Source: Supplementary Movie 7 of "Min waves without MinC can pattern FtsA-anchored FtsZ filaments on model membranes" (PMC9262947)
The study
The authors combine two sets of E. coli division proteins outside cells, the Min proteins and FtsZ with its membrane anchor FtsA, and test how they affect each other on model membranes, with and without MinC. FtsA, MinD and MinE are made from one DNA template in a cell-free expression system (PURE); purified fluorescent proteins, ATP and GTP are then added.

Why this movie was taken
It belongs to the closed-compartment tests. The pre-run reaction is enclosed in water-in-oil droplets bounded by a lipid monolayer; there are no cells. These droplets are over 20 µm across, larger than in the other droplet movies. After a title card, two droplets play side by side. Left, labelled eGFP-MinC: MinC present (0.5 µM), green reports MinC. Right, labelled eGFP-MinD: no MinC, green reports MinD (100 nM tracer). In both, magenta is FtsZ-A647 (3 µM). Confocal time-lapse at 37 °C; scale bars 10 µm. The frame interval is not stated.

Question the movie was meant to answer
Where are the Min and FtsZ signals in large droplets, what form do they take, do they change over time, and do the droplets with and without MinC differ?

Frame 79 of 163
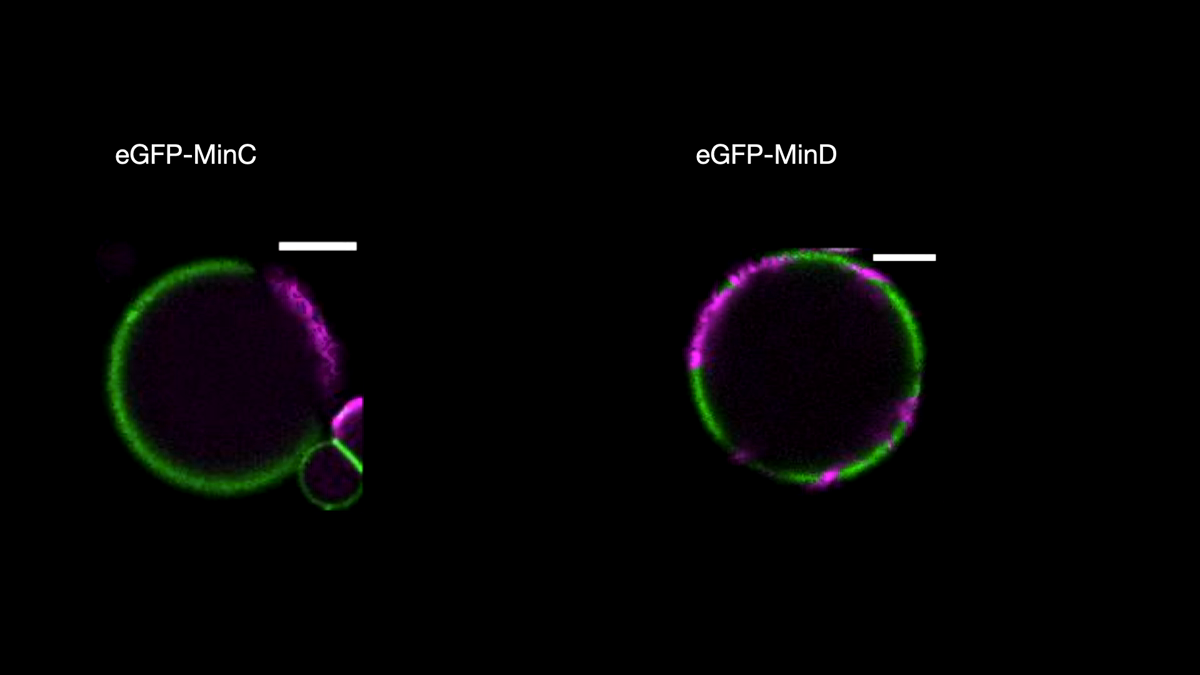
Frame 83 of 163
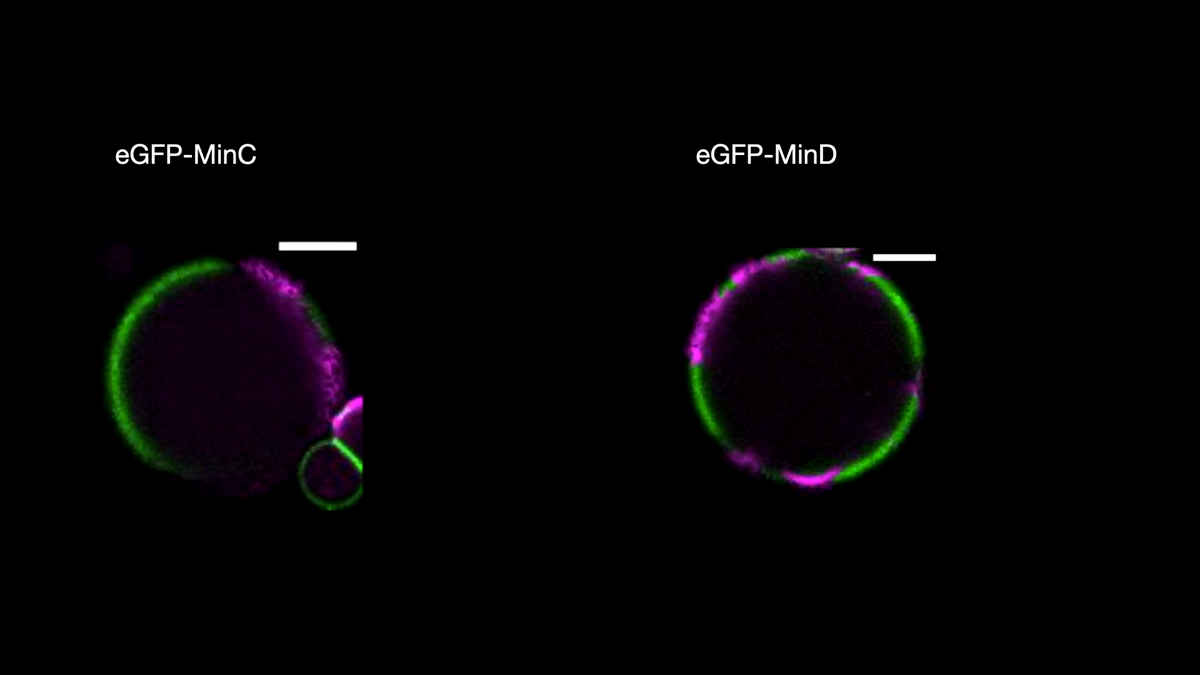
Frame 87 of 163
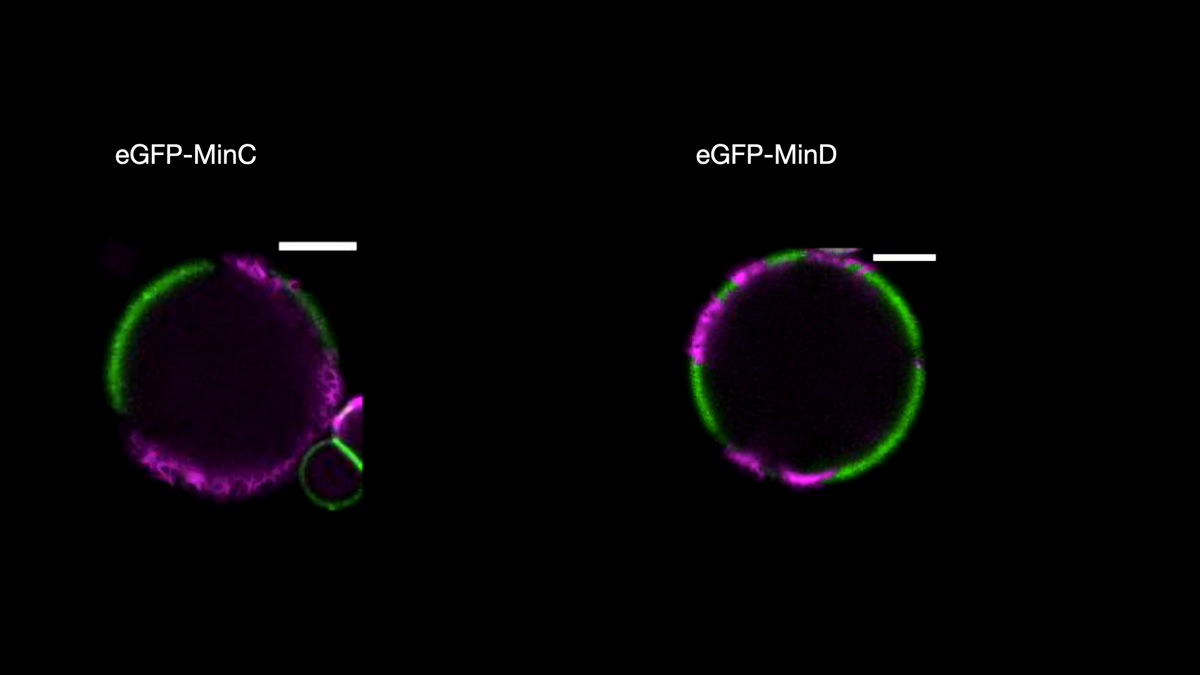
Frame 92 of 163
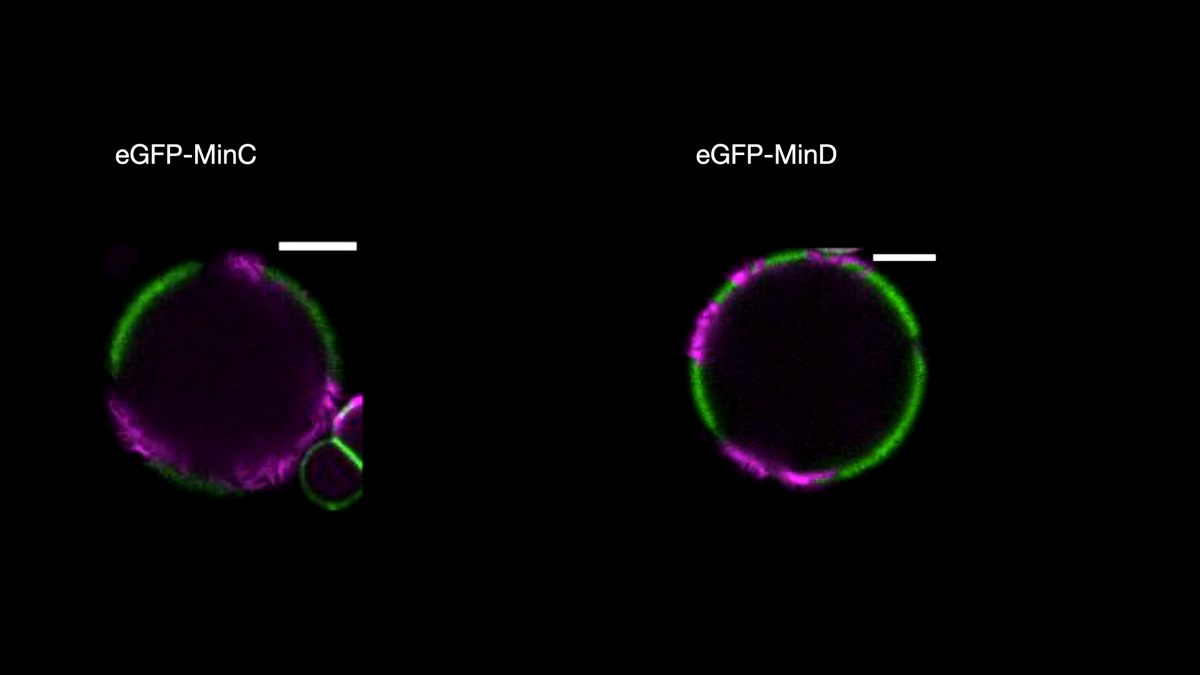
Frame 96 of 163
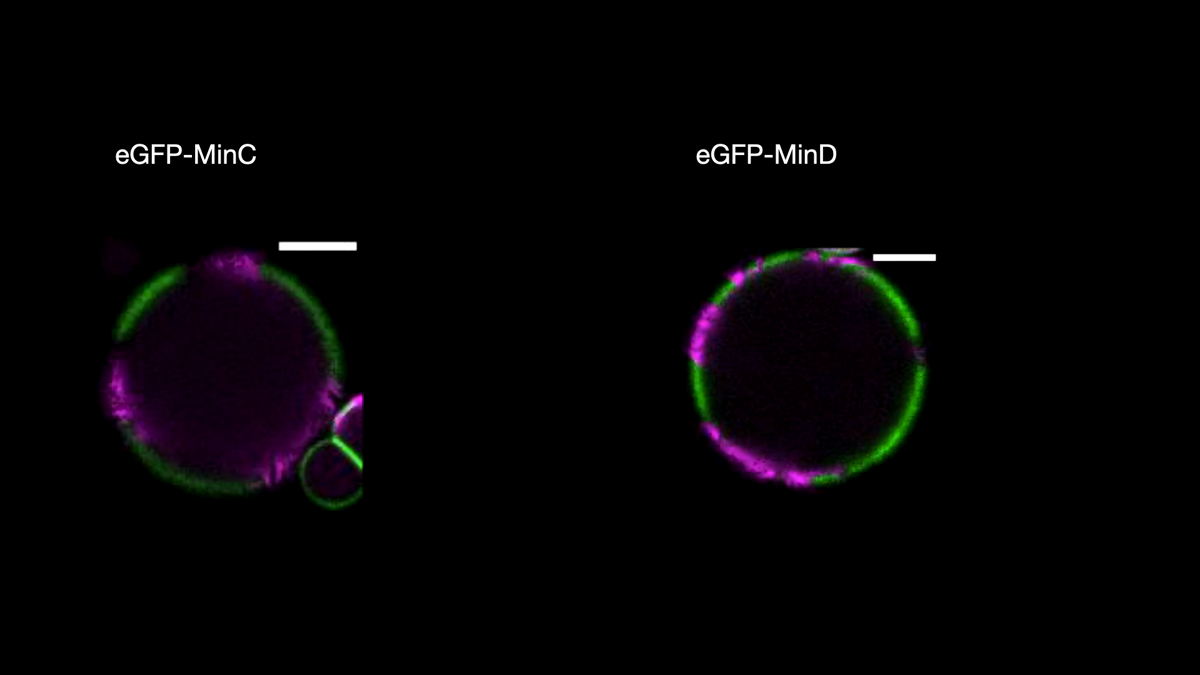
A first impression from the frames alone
MinD nucleates inside established FtsZ and splits it, even without MinC. Seen: new short Min arcs appear within FtsZ-covered membrane rather than only at Min edges (with MinC 83 and 92; without MinC 79-87, 117 and 139-143), then widen and leave FtsZ on either side. This argues against a simple picture of two films exchanging only at their borders. Inference: FtsA-FtsZ leaves enough lipid for cooperative MinD binding. MinD alone may then displace FtsA-FtsZ by crowding or lipid competition, without the MinC-FtsZ antagonism known from cells.

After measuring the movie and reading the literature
New Min patches appear inside FtsZ-covered droplet membrane
In sections through large droplets, some new Min arcs (two of the five first-reader events, plus one more) do appear between stretches of the division protein FtsZ, with and without MinC, but one optical slice cannot tell true nucleation from a wave arriving from above or below.

In these droplets FtsZ and Min proteins take turns on the inner lipid surface. The first reader noticed new Min arcs opening inside FtsZ, even without MinC, and proposed that MinD nucleates there and pushes FtsZ away.

The test that would decide this, imaging the whole surface in 3D, is not possible from a single section, so the cause stays open. Of the five events named, two are confirmed as new arcs with FtsZ on both sides, one has little FtsZ on one side, and two are growth of arcs already there; I added one more onset. With MinC, an arc opens near 330 degrees at frames 79-83: green rises from 13 to 68 while FtsZ falls from 150 to 39. Another opens near 105 degrees at frame 87. At both, FtsZ had arrived only one to three time points before, so it was not established. The cleanest MinC-free case is near 12 degrees: green 14 to 137 over frames 107-117, FtsZ from 112 to 26. The MinC clip restarts at frame 125, so its later 'repeat' is the same footage. In Movie 5, 11 of 22 new arcs, in five of six droplets, were flanked by FtsZ, some weakly; about half of new arcs are not.

I prefer, at about 60%, that the arcs are the next cycle of the Min pattern. In the one MinC droplet, new Min follows FtsZ arrival around the edge (r=0.95, though the search order inflates this), and at 50-110 degrees old Min vanished almost together over about 15 um, as if a front crossed the section face-on. Against this, arrival order does not explain why Min restarts at 105 degrees, the lag varies widely, and the MinC-free droplet was not given this test. Flat-membrane movies gave no convincing isolated birth in 0 of 3, yet Fig. 4e shows Min islands enclosed by FtsZ with and without MinC. True nucleation stays at about 30%.

One MinC-free site kept green and FtsZ together for about ten time points (247 degrees), so arrival of Min does not always clear FtsZ promptly. How FtsZ leaves is untested here.

The wider claim, that MinDE patterns FtsA-FtsZ without MinC by acting as a steric barrier, is the source paper's own, with precedent in Ramm 2018 and later vesicle work. What remains is where new Min domains start, a small unresolved detail.

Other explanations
1. True local MinD nucleation within FtsZ-covered membrane (about 30%). For: 3 flanked onsets in the main movie (about 330 and 105 deg MinC, 12 deg MinD) and the unexplained site choice at 105 deg; Fig. 4e shows Min islands enclosed by FtsZ near the dome, with and without MinC, but stills do not show birth. Against: 0 of 3 flat-membrane movies show a clear isolated birth; about half of new arcs are not flanked; single section.
2. Overlap, noise or thresholding (about 10% overall; likely for the weakest hits). Against for the main events: green rises several-fold as magenta falls and domains persist. For: onset frames shift with threshold, and a one-frame FtsZ strip (MinD, frame 124) shows sudden changes that cannot be trusted.
Mechanism (crowding or lipid competition, direct MinD-FtsZ contact, MinE effects): untested here; FtsA unlabelled. In the MinC droplet, green is MinC, so MinD itself is not seen.

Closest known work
Nearest: PMC9262947 (source; opened): same droplets, same MinC-independent exclusion, same steric explanation. Left over: where new Min domains begin, which I did not see analysed and which this movie cannot settle.
PMC6158289 (Ramm 2018; opened in passages): MinDE alone drives unrelated membrane-bound proteins, including an FtsA targeting-sequence construct, into anticorrelated waves on flat membranes; no FtsA-FtsZ mesh splitting in droplets in what I read.
PMC9569390 (Oct 2022; opened in passages): MinC dispensable for FtsZ-ring positioning in vesicles; with MinC, travelling Min waves continuously rearrange the FtsA-FtsZ mesh; no onset-site analysis in what I read.
PMC4215534 (abstract only): MinCDE oscillations and gradients in compartments.

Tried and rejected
MinC second pass as a repeat cycle: rejected, it is a replay. First circle fit for the MinC kymograph failed and was redone. Constant FtsZ dwell: not found. FtsZ arrival order as predictor of the onset site near 105 deg: came out against. Automatic nucleus search on flat membranes: only edge, tiny, transient or puncta candidates; that search had no en-face positive control. First Movie 5 run ran out of memory, redone. Not run: timing test on the MinD droplet, null for r=0.95, Movie 6 kymographs, absolute speeds (frame interval not known).

